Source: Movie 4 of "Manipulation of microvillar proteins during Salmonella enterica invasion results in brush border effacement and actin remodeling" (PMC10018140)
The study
The authors use live imaging of polarized epithelial cells to examine how Salmonella enterica and its secreted effector proteins act on the host actin cytoskeleton and on the brush border, the array of microvilli on the apical cell side.

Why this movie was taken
It shows the apical side of MDCK (dog kidney epithelial) cells expressing Lifeact-eGFP, which labels F-actin (green; the signal is taken to be proportional to the amount of F-actin). The caption mentions no bacteria or drug and no bacterial channel is apparent, so the cells are presumably uninfected, but this is not stated. Spinning disc microscopy, single panel. The printed clock (h:min:sec.ms) runs from 0 to 20 min 33 s over 135 frames, about 9 s apart if evenly spaced. The printed scale bar is 5 µm; the caption says 10 µm and min:sec, so the match to this caption is not fully certain.

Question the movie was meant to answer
How do microvilli and other F-actin at the apical side of these cells look and behave over time?

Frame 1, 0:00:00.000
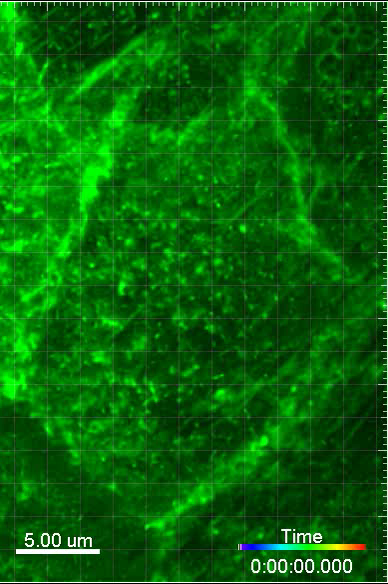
These MDCK cells form a polarized kidney epithelium, and Lifeact-eGFP reports the F-actin near their apical face. From other work, each microvillus is a finger of membrane around a bundle of parallel actin filaments, cross-linked by proteins such as villin and espin, tied to the membrane by ezrin and rooted in a cortical actin-myosin mesh. At the cell edge, an actomyosin belt links to the junctions and carries tension between neighbours. Microvillar filaments add subunits at their tips and lose them at their bases, so a microvillus can persist while its actin is replaced. The movie tests how stable these structures are, presumably without bacteria, giving a reference for Salmonella effectors that remodel actin.

At the start, one cell shows most of its apical surface, bounded by thick, uneven junctional F-actin. Its surface carries scattered dots and short rods, probably microvilli seen end-on or tilted and small clusters of them, over a weaker cortical haze. The brush border may be patchy, but closely packed microvilli, 72 to 114 nm wide and about 61 nm apart in mouse intestine [PMC13559527], would blur into the haze here, so the dots mark only the brightest or best separated. The left-hand neighbour holds more Lifeact signal, from expression or actin content. Straight bundles near some borders may lie in the cortex or deeper, and small actin rings in the upper right neighbour could surround vesicles or membrane pits. One frame cannot show turnover.

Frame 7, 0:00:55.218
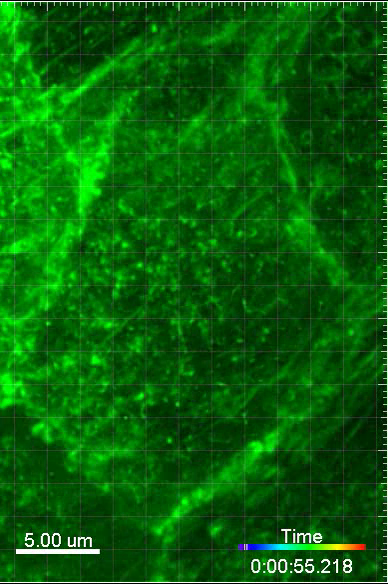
The cell keeps its overall actin architecture while remodelling the fine structures within it. Over 55 s, the junctional belts and faint straight bundles stay recognisable, but the apical dots and rods shift, merge, separate, brighten or fade, and their pattern loses about half its similarity to the start within 40 s. If these are microvilli, they are probably leaning, clustering and sliding on a moving cortex as well as assembling and disassembling. The brightest dots also become fewer and stand out less, faster than the surrounding signal dims; bleaching, a slight focus change or real loss of bundled actin could all contribute.

The left neighbour shows a faster event: an actin patch swells into a compact bright body by 9 s, opens into a ring by 28 s, then shrinks and dims. That sequence would suit actin assembling around a membrane cup or vesicle and then disassembling, though no membrane marker confirms it. The left junction thins above its brightest stretch while a side strand joining it sharpens, suggesting local redistribution of junctional actin, perhaps by myosin. The upper right neighbour's rings fade but can still be traced in part, so their actin is thinning or they are leaving the focal plane.

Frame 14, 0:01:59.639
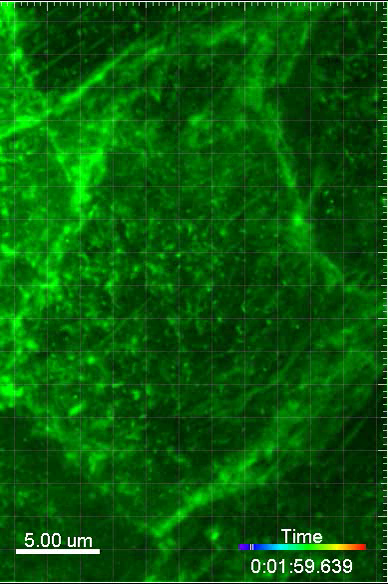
The junctional belts now remodel most clearly, concentrating actin at one site while thinning it at others and staying continuous overall. On the right border, a diffuse patch condenses from about 1:13 into a compact focus that persists to 1:59, where a faint strand from the neighbour meets the junction. Myosin could be gathering filaments there, or new actin could be assembling; Lifeact cannot separate these. The lower border does the reverse: its bright clump shrinks by 1:13 and is gone by 1:32, leaving a smoother, broader band, so that actin has probably dispersed or disassembled.

On the left, the dense wedge loosens into separate strands, and its side strand becomes thinner and straighter, consistent with bundling under tension, though tension is not measured. A small focus shift could contribute to these changes.

The apical dots and rods keep rearranging, and they continue to lose prominence: by 1:59 the brightest stand out about 30% less than at the start, while the apical signal as a whole has dropped about 13%. Bleaching probably explains part of this. The rest could be microvillar bundles shortening, dispersing or leaving focus, so the population is not yet holding a constant amount of bright actin.

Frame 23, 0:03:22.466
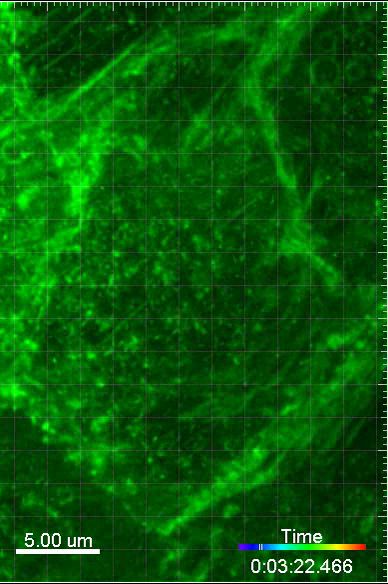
The cell is now dispersing some of its junctional actin concentrations, so these look like transient states of the belt. The compact focus on the right border holds until about 2:08, loosens by 2:27 and is gone by 2:45; by 3:04 a broader, branching mesh lies just below it. Filaments have probably spread along the junction, or the focus disassembled while new actin formed beside it.

On the left, the side strand breaks up from 2:27 instead of maturing into a stable cable, which weakens the tension-bundling idea. The upper belt's bright left stretch also fades, leaving a thinner line. Meanwhile, patches appear along the inner lower-right belt from 2:45, and another brightens in the left neighbour.

A ring about 1.6 µm across is clear again in the upper right neighbour by 2:27, at the site where a ring lay at the start, with others beside it by 2:45. One lasting vesicle or pit whose actin rim comes and goes, or moves through focus, fits this better than a succession of new ones. The apical dots and rods keep rearranging and the brightest still decline, but many persist.

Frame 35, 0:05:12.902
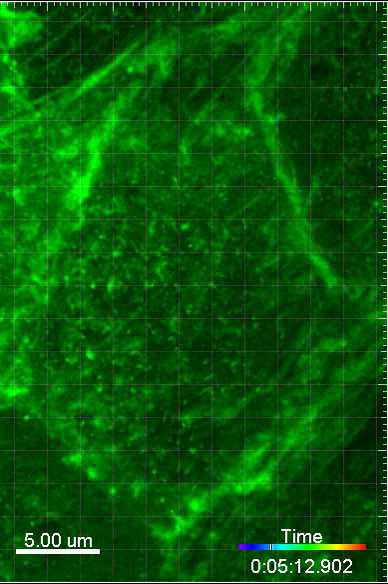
The cell is now gathering loose junctional actin into narrower bands on two sides. On the left, the broad wedge condenses from about 3:59 and by 4:54 is a compact band, brightest at its lower end. On the right, the branching mesh is drawn into a single smooth line by 4:36, so it was another transient state of the belt. Myosin sliding and cross-linking of filaments could do this, as could selective loss of the loose ones. The lower belt behaves differently: its smooth lower end has broken into patches by 3:50 and these brighten to 5:12, so neighbouring junctions remodel independently rather than contracting together.

In the left neighbour, an actin ring about 1.3 µm across, faintly visible from 3:22, is clearest around 4:36 and gone by 5:12. The upper right neighbour's ring loses its rim by 4:36 but leaves a dark round area in its place, possibly a vesicle that has shed its actin coat, though a focus change could also hide the rim.

The apical dots and rods keep reshuffling, now at similar density, so their early decline has slowed.

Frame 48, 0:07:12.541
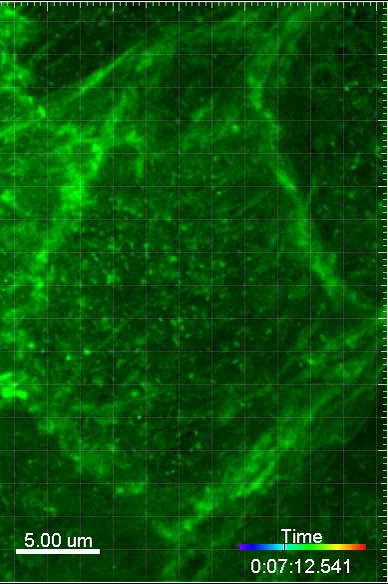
The left junction is now spreading actin outward from the band it had just compacted, so that dense state was also temporary. On its inner side, a patch appears by 5:49 and by 6:35 extends into a hooked strand over the cell's own cortex, where it persists. In the left neighbour, patches gather from 5:49 and by 6:54 form an arch that meets the junction, as the band's upper stretch fades. Filaments could be peeling off the belt, or new branches assembling beside it as old ones disassemble. Lower down, the same belt becomes more continuous.

The lower-right belt loosens into roughly parallel strands by 6:54, while its lower end dims. On the right, a short stretch brightens around 6:08 to 6:54, then softens.

The dark round area in the upper right neighbour shows an actin rim again by 6:54. This weakens the idea of a single coat-shedding event; a lasting vesicle or pit could be regaining actin, or returning to focus.

The apical dots keep reshuffling without clear loss.

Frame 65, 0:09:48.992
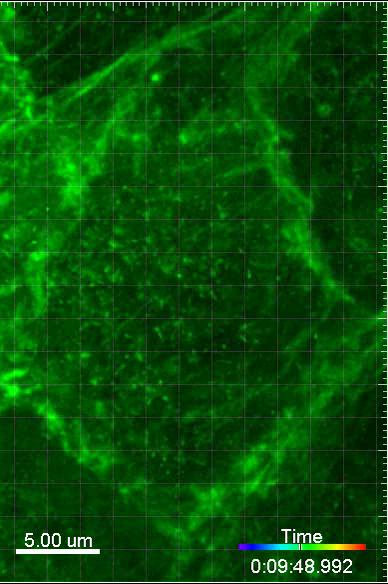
The left junction is now losing the side structures it had just built, so the belt's outgrowths turn over within a minute or two. The hooked strand on its inner side loses its outer limb between 7:40 and 8:00, leaving a rounded patch that is a compact spot by 8:35 and then fades; by 9:48 only a faint trace marks the limb's old position. In the left neighbour, the arch closes into a small ring at 7:40, forms bright knobs by 8:07 and loses them by 8:35, leaving a diffuse wedge. Severing and disassembly, or myosin drawing filaments together first, could explain this. The belt's recently continuous lower part thins in the middle.

Other borders again act independently. The lower-left belt condenses into a narrower band from about 8:35, while the lower-right belt becomes broader and patchier. By 9:48 the right junction is more jagged, and a strand reaches from it across the cell's cortex, perhaps a sign of uneven pulling.

A compact spot near the upper border appears by 8:53 and brightens, suggesting local actin assembly. The apical dots still reshuffle at similar density.

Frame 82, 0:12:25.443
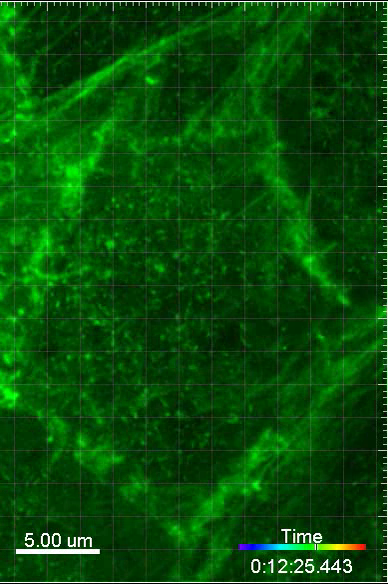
The apical surface now shows that its structures differ in lifetime. One star-shaped actin cluster in the upper half of the cell is clear from 10:16 and stays in nearly the same place to 12:25, dimming at times, while most dots around it reshuffle. It may be several microvilli leaning together at their tips, so the population is not uniformly short-lived. The spot near the upper border also lasts until about 11:57, then becomes elongated.

The belts keep remodelling independently. The lower-right strands draw into a narrower band by 11:57, whereas the lower-left band breaks into dimmer patches. The right junction loses its inward strand by 11:30 and straightens, so any uneven pull there was brief. On the left, a short strand brightens again from 11:02 to 11:39 where the earlier hook's outer limb had lain, suggesting that outgrowths reuse a site in the cortex, perhaps a filament remnant that regains actin or returns to focus. Farther down, the middle of the belt regains actin and by 12:25 sends out a branched strand of its own.

Straight bundles sharpen near the upper and right corners as the upper cortical arc fades, perhaps through bundling, though a slightly deeper focus could do the same.

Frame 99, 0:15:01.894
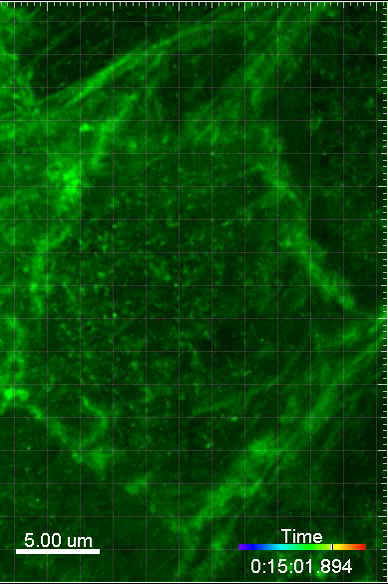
The star-shaped apical cluster now comes apart. By 12:44 it has separated into two or three compact spots, which drift apart slightly, stay grouped for about a minute and then shrink and dim one by one, with only small remnants at 15:01. This supports the idea that it was several microvilli held together, since a single bundle would not be expected to split this way. Around it the apical dots and short rods keep reshuffling, with no clear change in number or shape beyond gradual dimming.

The left junction is rejoining its belt at one point while opening it at another. Its branched inward strand is gone by 13:20, another short-lived outgrowth. From about 14:06 a thin strand bridges the gap below the bright wedge, and by 14:34 it links the wedge to the lower belt. New filaments could be assembling there, or existing ones sliding together. By 15:01 the belt above the wedge has thinned to a gap, and a compact spot, first visible in the left neighbour at 13:48, has brightened beside it.

The lower-left belt narrows toward its left corner, and from 14:34 a curved strand grows over the cell's cortex, so hooked outgrowths are not unique to the left junction. The right junction loses its outward spur by about 14:06, and the long-lived spot near the upper border fades by then.

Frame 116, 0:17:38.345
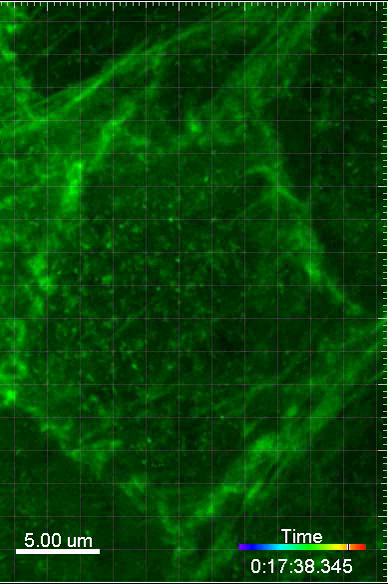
The left junction is again condensing its actin. Its diffuse wedge, which spread into the left neighbour at 15:01, draws into a compact band by 16:43 and is sharper by 17:38, consistent with myosin gathering filaments or loss of the loose ones. The thin bridge below it fades over the same period, so that reconnection lasted only a minute or two. The compact spot in the neighbour enlarges by 15:29 and is gone by 15:57, while the belt's upper end briefly curls into a hook, clearest at 15:57 to 16:15.

The lower-left curved strand shortens by 15:57 and then disappears, another transient outgrowth. On the right, the junction narrows toward its lower end, and a curved strand from its upper part over the cortex persists to 17:38. Actin also gathers along the upper border, with a new bright spot from 17:10.

The apical dots and short rods keep reshuffling. They dim slightly, along with the rest of the field, so bleaching is a likely cause, and neither their number relative to the local signal nor their shape gives a clear sign of microvilli being lost or rebuilt.

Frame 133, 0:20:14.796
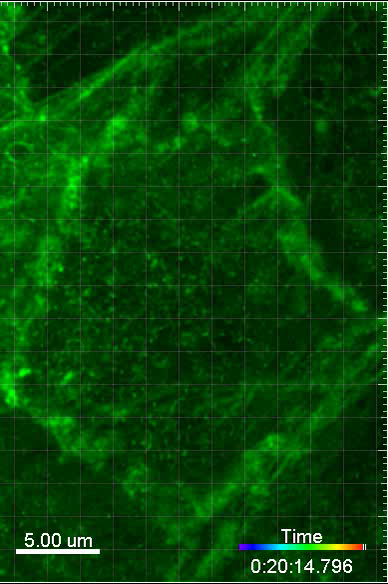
The left junction is now holding its actin band rather than dispersing it, so a compact state can outlast the one- to two-minute outgrowths. The band sharpened by 17:38 persists to 20:14, with a slightly beaded texture at the end, perhaps from actomyosin clusters, though myosin is unlabelled. Below it, separate patches merge into a broader, softer band.

The right junction forms a branched node by 18:33 that lasts to 20:14, with a dark rounded area between its arms. Its upper arm is the curved strand already there. Its lower arm is not a new outgrowth: it follows a thin straight bundle that has lain over the cortex since the start and now brightens where it meets the junction. Actin may be recruited onto this older cable, or the belt may be pulling on it. The belt below widens from 18:33 and its lower end thickens, reversing the earlier narrowing. New assembly or spreading of existing filaments could do this.

In the left neighbour, an actin ring about 1.5 µm across appears by 19:01 and persists, outlasting earlier rings there; it could surround a vesicle or pit.

The apical dots and rods keep reshuffling at similar density over a dim background, with no lasting loss evident.

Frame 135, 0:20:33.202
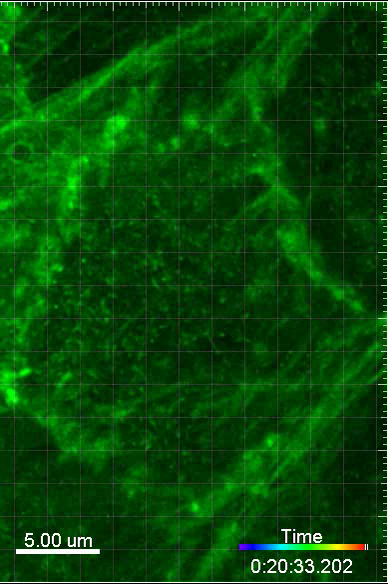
Over these last 18 s the cell keeps its larger actin structures while small ones still turn over. A compact spot forms at the lower end of the lower-right belt by 20:23 and is brighter at 20:33, too fast for new protein synthesis, so existing actin is probably assembling or being gathered there. At the upper end of the left junction, a patch extends down toward the beaded band, which persists. The left neighbour's ring also persists. The right node keeps its arms, but the dark area between them becomes less distinct. The whole field brightens by about 7% in the final frame and fibres along the borders stand out more, so a slightly deeper focus probably contributes to these last changes, although the spot brightens by more than that.

The apical dots and short rods reshuffle again. Across the movie, these presumably uninfected cells retain an apical F-actin population and their overall boundaries by continual local remodelling. The brightest dots fell most steeply in the first three minutes and then dimmed slowly with the rest of the field, so the pattern persists but its amount is not shown to be constant, and Lifeact alone cannot separate microvillar movement from filament turnover.

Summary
These MDCK cells hold an F-actin architecture while rebuilding its parts. Junctional belts outline one cell throughout, but each border condenses, spreads, thins and regrows on its own schedule. The right-border focus visible at 1:59 had become a branching mesh by 3:22. The left belt compacted by 4:54, put out a hooked strand by 6:54 and lost it by about 8:00, yet part of that strand returned at the same place at 11:02. A later compact band there lasted from about 16:43 to the end. Assembly, disassembly and myosin-driven sliding could all contribute, but only F-actin is labelled.

Over the apical face, dots and short rods, probably microvilli or clusters, reshuffled so that their pattern lost about half its similarity in 40 s at the start and somewhat more slowly later. One star-shaped cluster lasted from 10:16 to past 12:25, then split into two or three spots by 12:44. The brightest dots declined most in the first three minutes, faster than the surrounding signal (about 38% against 16%), and afterwards dimmed with the whole field. Bleaching is the likely cause of the slow part; the early part could also include focus change or real loss of bundled actin.

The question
The movie answers partly. Presumptive microvilli appear as irregular dots and short rods over a haze (0:00, 9:48); closely packed microvilli would not be resolved, so true density is unknown. They are mobile or short-lived, and nine-second sampling and similar neighbours prevent most from being followed individually. Their shape shows no sustained trend. Other apical F-actin forms belts, strands and rings that remodel over one to several minutes (compare 0:00, 3:22, 9:48 and 20:33), and straight bundles that last throughout. The view from above shows neither microvillar height nor membrane, so identity, length and turnover remain unproved. No micrometre-wide bright ruffle like those in the study's infected movies appears, which fits an uninfected reference, but infection status is unstated.

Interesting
1. Actin rings about 1.3 to 1.7 µm across recur in neighbouring cells. In the upper right neighbour, a rim comes and goes around what is probably one dark round body, present from 0:00 to the end: rimmed at 0:00, 2:27 and 6:54, bare at 4:36 and late. It could be a vacuole or pit that repeatedly gains and loses an actin coat, or one moving through focus. I am confident of the rings, less so that it is one body throughout. A membrane dye, fluid-phase dextran and z-stacks would test this.

2. Junctions extend hooked or branched strands over the apical cortex, most lost within minutes, although the right node persists. The hook site was used twice, and the node's lower arm grew on an older straight bundle, so existing cables may guide where strands form. They may be local Arp2/3 assembly or filaments pulled from the belt. The strands are clear; the mechanism is uncertain. Myosin-II imaging, Arp2/3 or myosin inhibition, and photobleaching could separate these.

3. Straight bundles near the upper-left border and beside the right junction persist from 0:00 to 20:33 while the dots reshuffle, and parallel strands sharpen along the lower right late. They may be stable cortical cables bearing tension, or deeper stress fibres entering focus. I have good confidence in their persistence, low confidence in their depth. Z-stacks and laser cutting would test both.

